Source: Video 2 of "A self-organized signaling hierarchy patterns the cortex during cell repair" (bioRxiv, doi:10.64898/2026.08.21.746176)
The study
The authors wound living Xenopus laevis oocytes with a laser, film the cell cortex by confocal microscopy, and use custom software to measure where and when Rho GTPase activity and proteins downstream of Cdc42 appear during repair.

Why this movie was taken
It is part of the basic description of direct Cdc42 targets, in a control oocyte injected with mRNAs for two probes. Red is mRFP-wGBD, which binds active, GTP-bound Cdc42 (Cdc42-T); cyan is Toca-1-eGFP, a Cdc42 effector that also binds the lipid PIP2. Left: merged image, an average projection of six optical planes 1 µm apart. Right: plot of spatially averaged, normalized intensity of both signals against distance from the wound center (0, at the right end of the axis; more negative is farther out). Frames are 6 s apart, with a printed clock from 0 to 144 s; the exact moment of wounding is not stated. The scale bar is not defined for the movie (20 µm in the paper's figure micrographs).

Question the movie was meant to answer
Where and when does Toca-1 appear after wounding, relative to active Cdc42?

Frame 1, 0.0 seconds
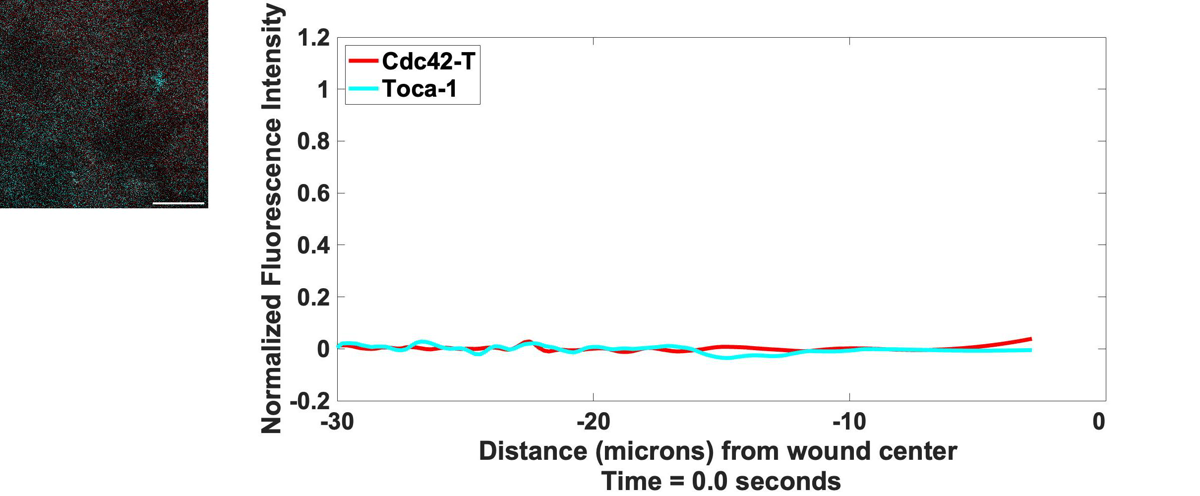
The oocyte is at baseline, with no organized repair response in its cortex yet. This giant cell is bounded by a plasma membrane lying on a thin actin cortex. From earlier work on frog oocytes, a laser hole lets calcium in, vesicles fuse to patch the membrane, and within tens of seconds Rho and Cdc42 become active in concentric zones (PMC6910828), with Rho inside and Cdc42 outside. Cdc42 drives actin assembly, Rho promotes myosin contraction, and the resulting ring closes over the wound.

Toca-1 can link Cdc42 to that actin assembly: its F-BAR domain binds PIP2-containing, curved membrane, its HR1 domain binds Cdc42-GTP, though only with micromolar affinity, and its SH3 domain engages N-WASP (PMC4919469). The experiment asks whether Toca-1 simply follows active Cdc42, or whether its position and timing differ, as lipid binding might allow.

At clock zero neither probe is concentrated in a ring, and both radial profiles stay near zero; the slight Cdc42-T rise at the innermost distances is too small to call activation. Toca-1 is diffuse except for one small cluster, probably a pre-existing membrane or endocytic site. A broad, dim area lies to one side of the field center and is probably uneven cortex; nothing here marks a wound.

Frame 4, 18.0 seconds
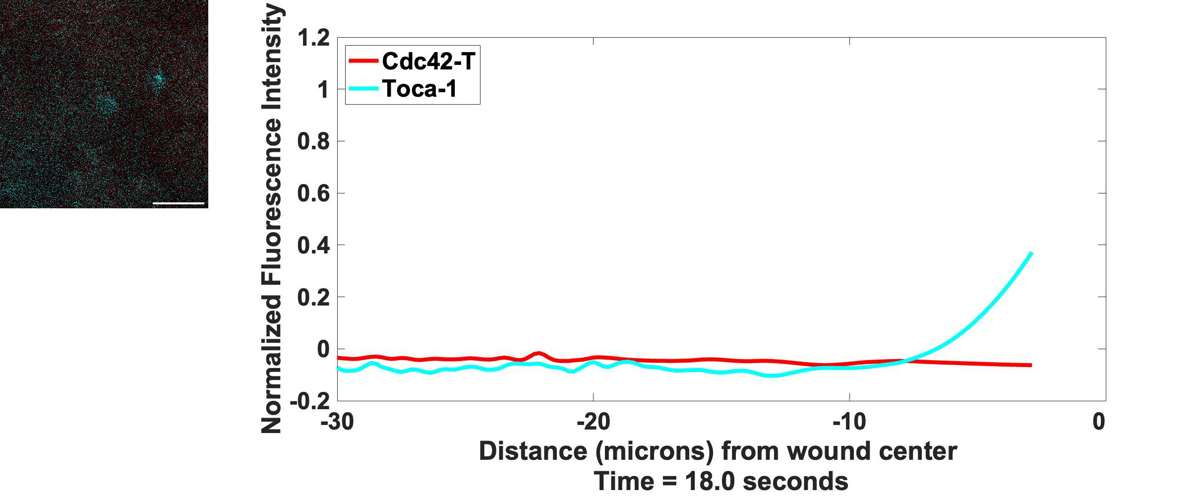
The oocyte has just been wounded, and a signal in the Toca-1 channel appears at the wound center before any Cdc42 activation is detectable. A compact patch, absent through 12 s, appears by 18 s. Its profile reaches about 0.37 at the innermost measured distance (3 µm) and falls to baseline by 7–8 µm, while Cdc42-T stays flat. The laser therefore probably fired between 12 and 18 s.

If the patch is Toca-1, active Cdc42 is probably not what first brings it in: its F-BAR domain may bind PIP2 or curved membrane created as vesicles fuse over the hole. Cdc42-GTP below the wGBD probe's detection limit, or laser-induced fluorescence in the GFP channel, remains possible, so this is not yet evidence of recruitment; persistence and later reshaping of the patch would help to decide. Both signals also drop by about a fifth over the whole field. A fall that uniform and shared is too general for Toca-1 or Cdc42 redistribution, and similar dimming accompanies the wounding frame in other oocytes of the study, so it is probably a side effect of the laser shot and supports the inferred wounding time.

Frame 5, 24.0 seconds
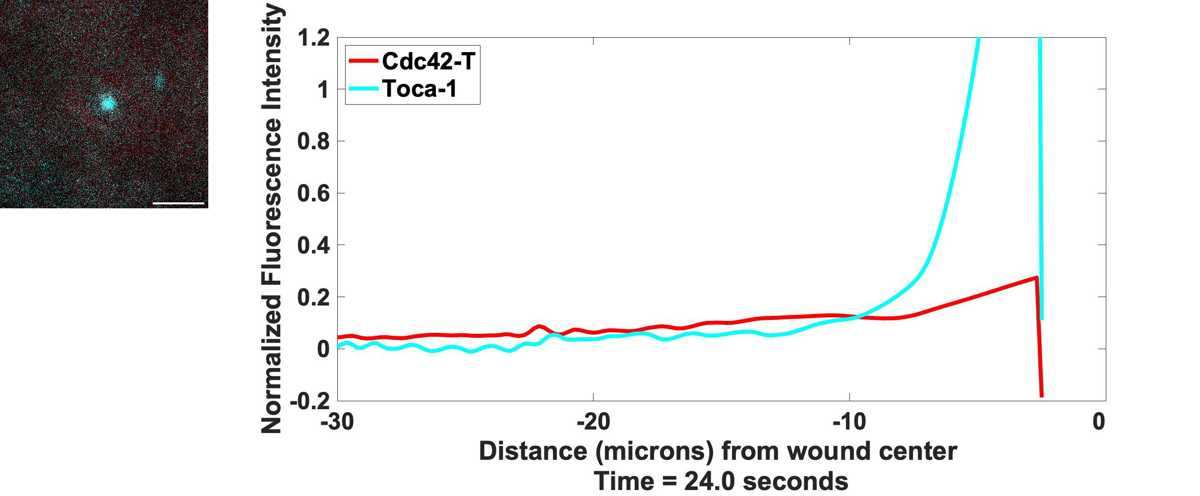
The signal in the Toca-1 channel is growing rapidly at the wound center, while Cdc42 activation is only beginning. The faint patch of 18 s has become an intense, compact spot, and its profile now exceeds the plot's upper limit of 1.2 within about 5 µm of the center. Its growth after first appearing fits continued Toca-1 recruitment, but fluorescent material gathering at the damaged site could look the same.

Cdc42-T rises to about 0.27 near the center and forms a weak, broad slope reaching beyond 10 µm, with a faint haze around the central spot but no ring. Distant Cdc42-T also rises by nearly 0.1, mostly recovery from the field-wide dip at 18 s, so only the excess near the wound suggests local activation. The abrupt fall of both curves at the innermost points is probably a profile-edge effect.

The Toca-1-channel signal is thus ahead of its GTPase partner at the center, which would be consistent with membrane or PIP2 binding at the new patch, though neither is imaged here.

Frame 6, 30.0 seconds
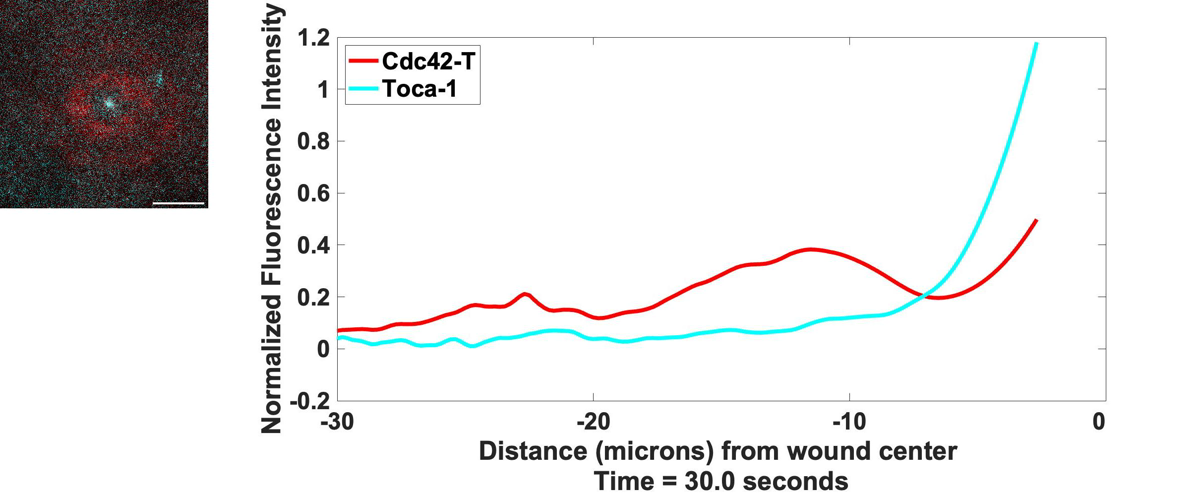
The oocyte has now switched on Cdc42 in a broad, patchy ring around the wound. Cdc42-T peaks near 0.38 at 11–12 µm and dips to 0.2 around 6–7 µm, with weaker patches near 22–25 µm that are strongest on one side. Appearance in place within 6 s suggests local activation rather than inward flow of already active Cdc42. In earlier oocyte work, the Cdc42-GAP Abr sits interior to the Cdc42 zone and lowers Cdc42 activity when overexpressed (PMC6910828), which could help hollow out the ring; neither Abr nor Rho is imaged here.

Toca-1 has not joined this ring: its profile stays near 0.1 at the Cdc42 peak, so active Cdc42 is not immediately sufficient to concentrate it. The central spot has shrunk and dimmed, suggesting that Toca-1 dissociates or that its membrane site is remodelled. So rapid a loss argues against sustained recruitment and keeps laser-induced fluorescence possible. Cdc42-T also rises at the center, but shared autofluorescence or a membrane plug could explain that overlap.

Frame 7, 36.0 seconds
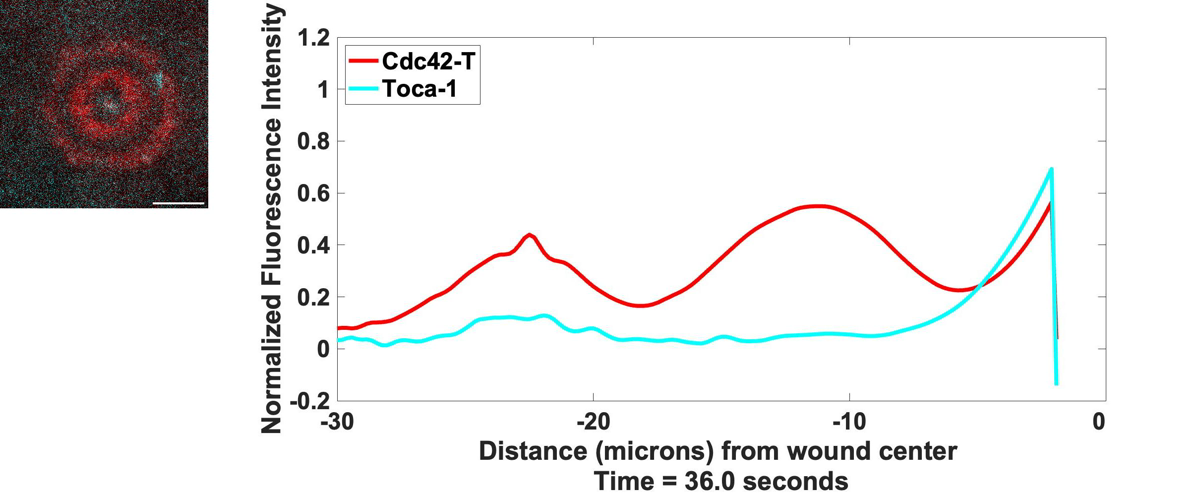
The oocyte now organizes active Cdc42 into two concentric zones. The inner Cdc42-T ring strengthens to about 0.55 at 11 µm, while the weak patches of 30 s, now recognizable as the start of an outer zone, become a nearly complete ring reaching 0.44 at 22–23 µm. Both peaks grow almost in place while the trough between them stays low, at 0.1–0.2, which argues against one ring splitting or a wave travelling outward. Local GEF activation with inhibition between the zones is more likely. The outer zone might mark a boundary of calcium or lipid signalling, but neither is imaged.

Toca-1 still ignores the stronger inner Cdc42 zone, staying near 0.05 there, but it has begun to join the weaker outer one. Its rise to about 0.12 at 21–25 µm is faint, yet it occurs around the circumference and not only where the pre-existing cluster lies. Active Cdc42 was already detectable there at 30 s, so Toca-1 follows it by about one frame. At the wound center the Toca-1-channel signal keeps fading, to about 0.7, supporting a transient early association or decaying laser-induced fluorescence.

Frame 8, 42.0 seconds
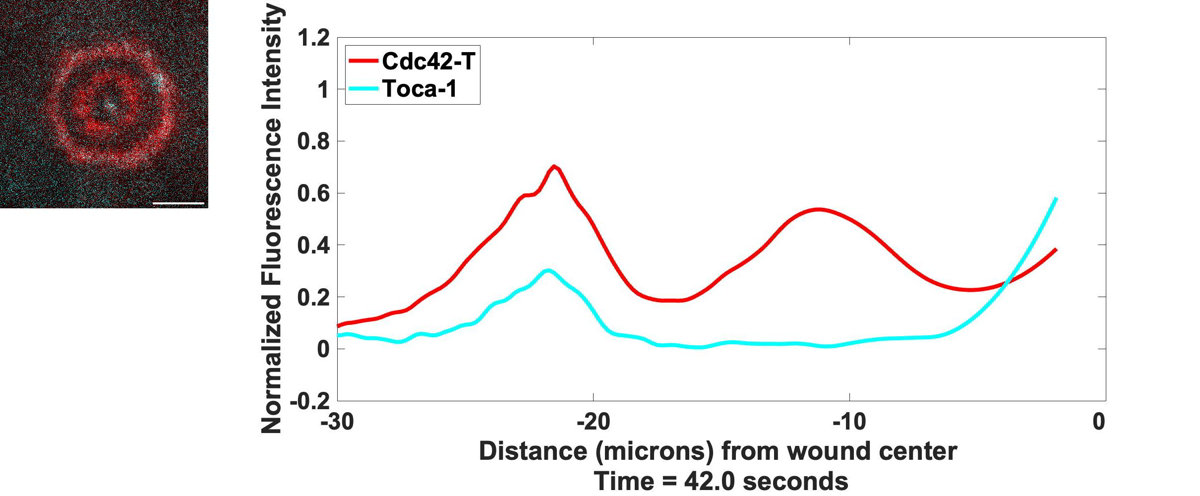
The oocyte is now clearly recruiting Toca-1 to the outer Cdc42 zone, extending the faint rise of 36 s. Toca-1 more than doubles there, from about 0.12 to 0.30. Its peak at about 22 µm nearly coincides with that of Cdc42-T, and it dots the whole ring. Active Cdc42 was visible here first, so Toca-1 follows it by roughly 6 s, although a weaker probe signal could exaggerate the lag.

The outer Cdc42 zone strengthens to 0.7 and sharpens, its peak moving about 1 µm inward, perhaps through faster activation on its inner side. Cdc42-T also creeps up over distant cortex, to about 0.14, so some of the rise is not confined to the zones. The inner zone stalls near 0.54, becomes patchier and still lacks Toca-1. It had already reached 0.55 at 36 s, whereas the outer zone, at only 0.44 then, gains Toca-1 by now, so Cdc42-GTP alone seems insufficient. Toca-1's HR1 domain binds Cdc42 only weakly, and membrane localization is thought to be needed for binding in cells (PMC4919469), so the inner zone may lack suitable membrane, such as PIP2-rich plasma membrane. The central spot keeps fading.

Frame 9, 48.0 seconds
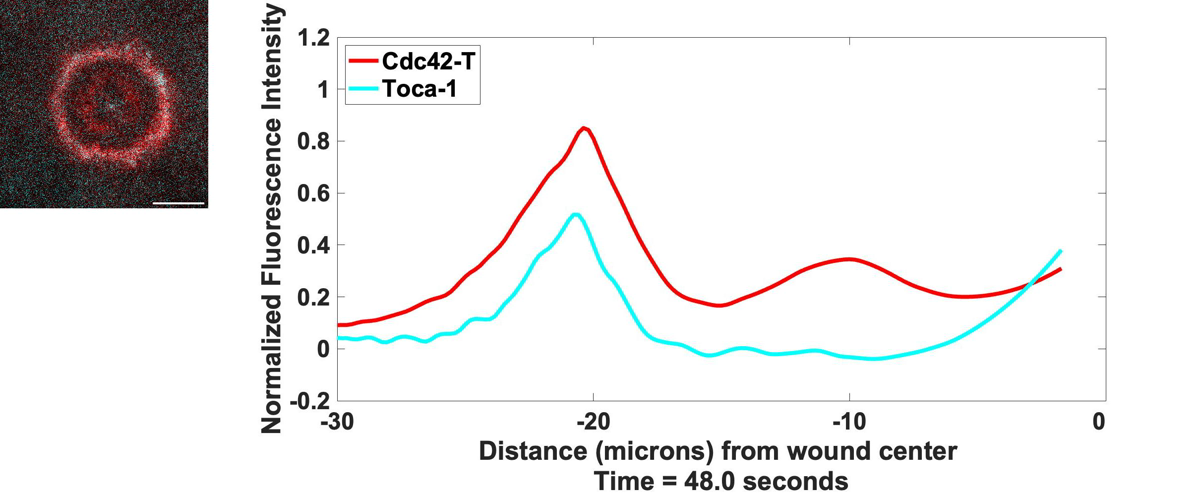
The oocyte is consolidating its response into one outer Cdc42 zone while the inner zone collapses. Outer Cdc42-T rises from 0.70 to 0.85 as inner Cdc42-T falls from 0.54 to about 0.34, becoming fragmented. Faster GTP hydrolysis, loss of GEF activity or extraction of active Cdc42 by RhoGDI, which earlier oocyte work showed around wounds (PMC6910828), could each empty the inner zone.

Toca-1 still accumulates in the outer zone, from 0.30 to 0.52, so it is now gaining proportionally faster than Cdc42-T, as expected of a follower catching up. Both peaks move about 1 µm inward, to 20–21 µm, either by activation on the inner side with loss behind or by cortical flow.

The inner zone has now been active for about 18 s without gaining Toca-1, whereas the outer zone gained it within one frame of activation. A short lifetime alone therefore poorly explains the inner zone's lack of Toca-1; differing membrane remains plausible. The central Toca-1-channel signal fades further, to about 0.38.

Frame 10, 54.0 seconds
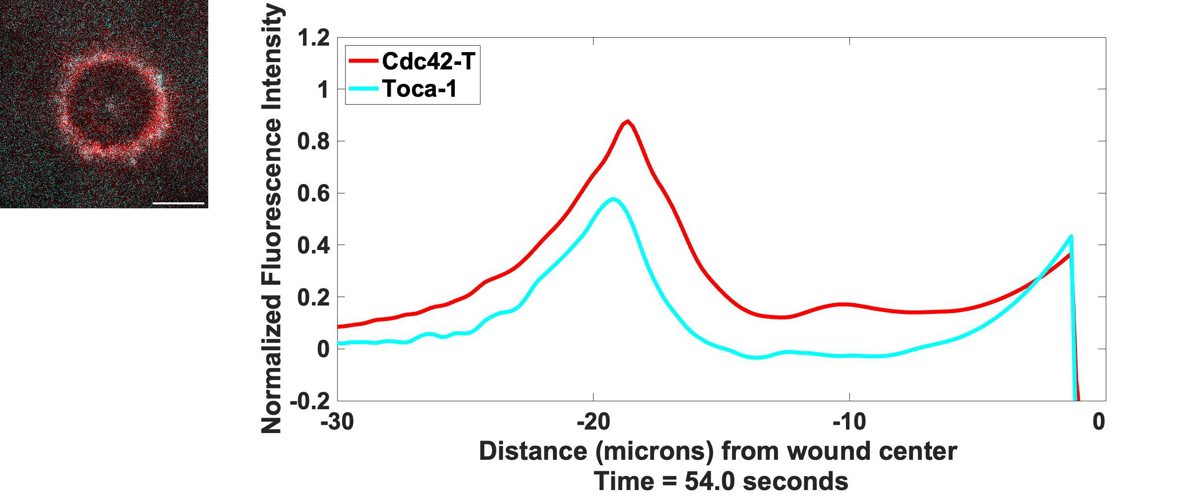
The oocyte has nearly finished switching off the inner Cdc42 zone and is now moving the outer one toward the wound. Inner Cdc42-T halves, from 0.34 to 0.17, leaving a largely cleared interior that Toca-1 never joined. Outer Cdc42-T barely grows, from 0.85 to 0.87, but its peak moves from about 20.3 to 18.7 µm, with Toca-1 shifting from 20.7 to 19.2 µm.

Both proteins rise on the ring's inner flank and fall on its outer flank. A bright Toca-1 cluster and a spot at the ring's outer edge hardly move inward as the ring passes them. If they lie in the cortex, this favors new activation ahead and inactivation behind over bulk cortical flow.

Toca-1 reaches 0.58, a smaller gain than before, so its recruitment is slowing. Its peak trails about 0.5 µm outside that of Cdc42-T, as expected if it follows with a delay, though the offset is small. The higher central value reflects a profile extending nearer the center, rather than clear renewed recruitment.

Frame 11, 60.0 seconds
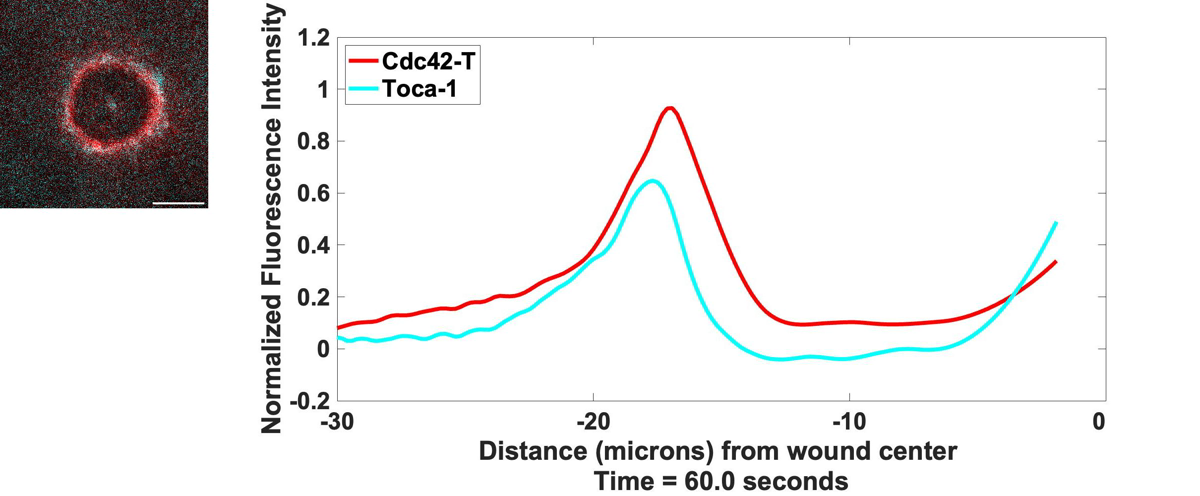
The oocyte has switched off the inner Cdc42 zone, leaving a low Cdc42-T plateau near 0.1, and is narrowing the surviving zone as it advances. The Cdc42-T peak moves from 18.7 to 17 µm, about 0.3 µm/s, and rises to 0.93. At 15 µm Cdc42-T roughly doubles, while at 20 µm it falls from about 0.67 to 0.38, so inactivation behind accompanies activation ahead.

Toca-1 trails more clearly: it peaks at 0.65 near 17.7 µm, is almost absent from the leading edge, and approaches Cdc42-T on the trailing side. The ring therefore has a Cdc42-rich inner rim and a Toca-1-enriched outer margin. At this speed, the offset corresponds to a delay of only 2–3 s, probably the time for binding and release. The bright Toca-1 cluster again stays nearly still as the ring moves past, further favoring treadmilling over bulk flow.

Central Toca-1 is slightly higher at matched distances, but few pixels contribute there.

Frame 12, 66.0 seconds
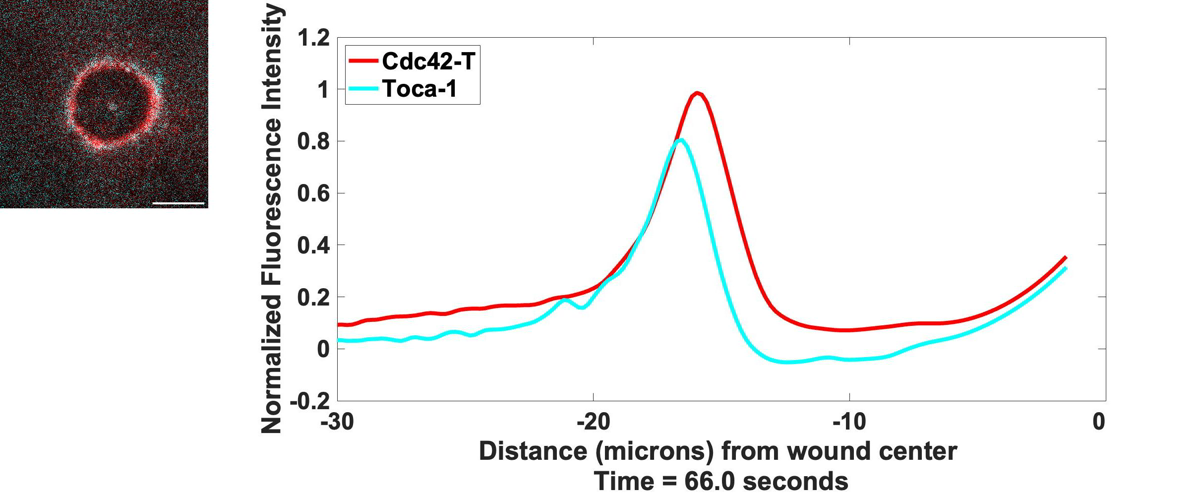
The oocyte is compacting its Cdc42 zone and the Toca-1 on it into a tighter ring, while inward travel slows. The Cdc42-T peak moves from 17 to 16 µm, about 0.2 µm/s, and rises only from 0.93 to 0.98, but its width at half height shrinks from roughly 4.5 to 3.7 µm. Most of the narrowing comes from the outer flank, where Cdc42-T at 18 µm falls from about 0.75 to 0.49. Summed around the ring, Cdc42-T drops by about 15%, so inactivation behind the ring is outpacing activation ahead.

Toca-1 gains more at its peak, 0.65 to 0.80, but its band also narrows and its total around the ring is unchanged, so the gain is concentration into a smaller band rather than new net recruitment. Toca-1 still trails by about 0.6 µm, now a 3–4 s delay, and its trailing flank overlies that of Cdc42-T, as if release tracks inactivation. Separate normalization means this is not equal abundance.

A Toca-1 bump near 21 µm matches the cluster left outside. The central Toca-1 increase at 60 s has reversed, so it was probably noise.

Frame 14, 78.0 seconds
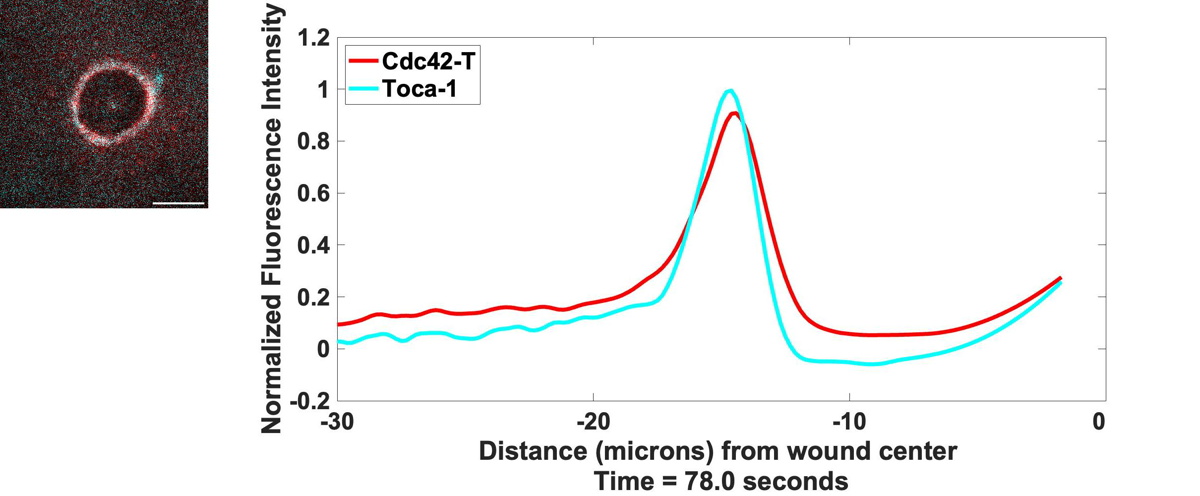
The oocyte's Cdc42 zone is losing activity while the Toca-1 on it is concentrated rather than lost. Cdc42-T reaches 1.0 at 72 s and falls to 0.91 by 78 s, whereas Toca-1 climbs from 0.80 through 0.93 to 1.0. Summed around the ring, however, Cdc42-T falls by about a quarter in these 12 s and Toca-1 by only about 5%. The rising Toca-1 peak is therefore mainly compaction into a narrower band on a smaller circumference, not a follower still catching up, and Toca-1 is outlasting the Cdc42-GTP around it, perhaps held by lipid or N-WASP.

The ring slows to about 0.12 µm/s, its Cdc42-T peak reaching 14.5 µm. Toca-1's lag shrinks from about 0.6 to 0.2 µm, roughly what a fixed 2–3 s delay gives at lower speed, though the difference is near measurement precision. Toca-1 still avoids the leading edge, but it now drops steeply behind the ring, where Cdc42-T keeps a longer tail, so the Toca-1-enriched outer margin I described at 60 s is fading. The outer Toca-1 cluster stays behind again.

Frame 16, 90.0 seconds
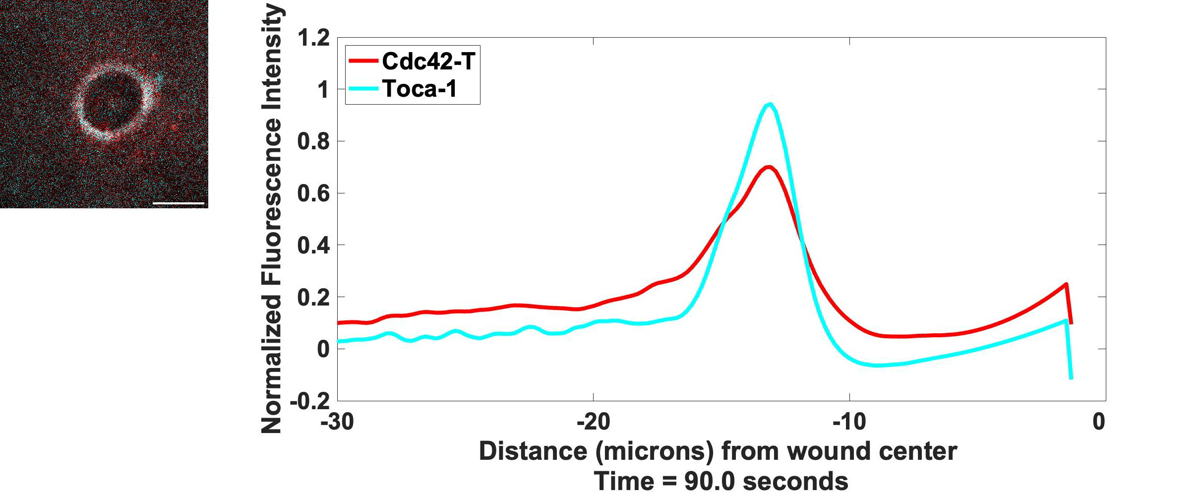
The oocyte is reducing Cdc42 activity across its ring, and Toca-1 is now declining too, but more slowly. At the peak the gap looks large: Cdc42-T falls from 0.91 through 0.80 to 0.70, while Toca-1 slips only from 1.0 to 0.94. Much of it comes from shape, because the Cdc42-T band widens from about 3.5 to 4.3 µm while Toca-1's stays near 3 µm; summed around the ring, Cdc42-T falls by roughly 18% and Toca-1 by 13%. The ring also becomes more oval, which blunts both radial averages. Distant Cdc42-T is steady, so simple probe bleaching is unlikely. GTP hydrolysis or RhoGDI extraction of active Cdc42 (PMC6910828) probably now outpaces activation, and lipid or N-WASP binding may slow Toca-1's release slightly; none of these partners is imaged.

The ring still advances at about 0.12 µm/s, reaching 13.1 µm, with a shoulder of Cdc42-T behind it. Toca-1's peak has caught up with that of Cdc42-T and its leading flank is closer, although speed has not changed. The fixed 2–3 s delay I proposed at 78 s is therefore weakened: the spatial lag seems to fade as Cdc42 activity declines, though the differences are near measurement precision.

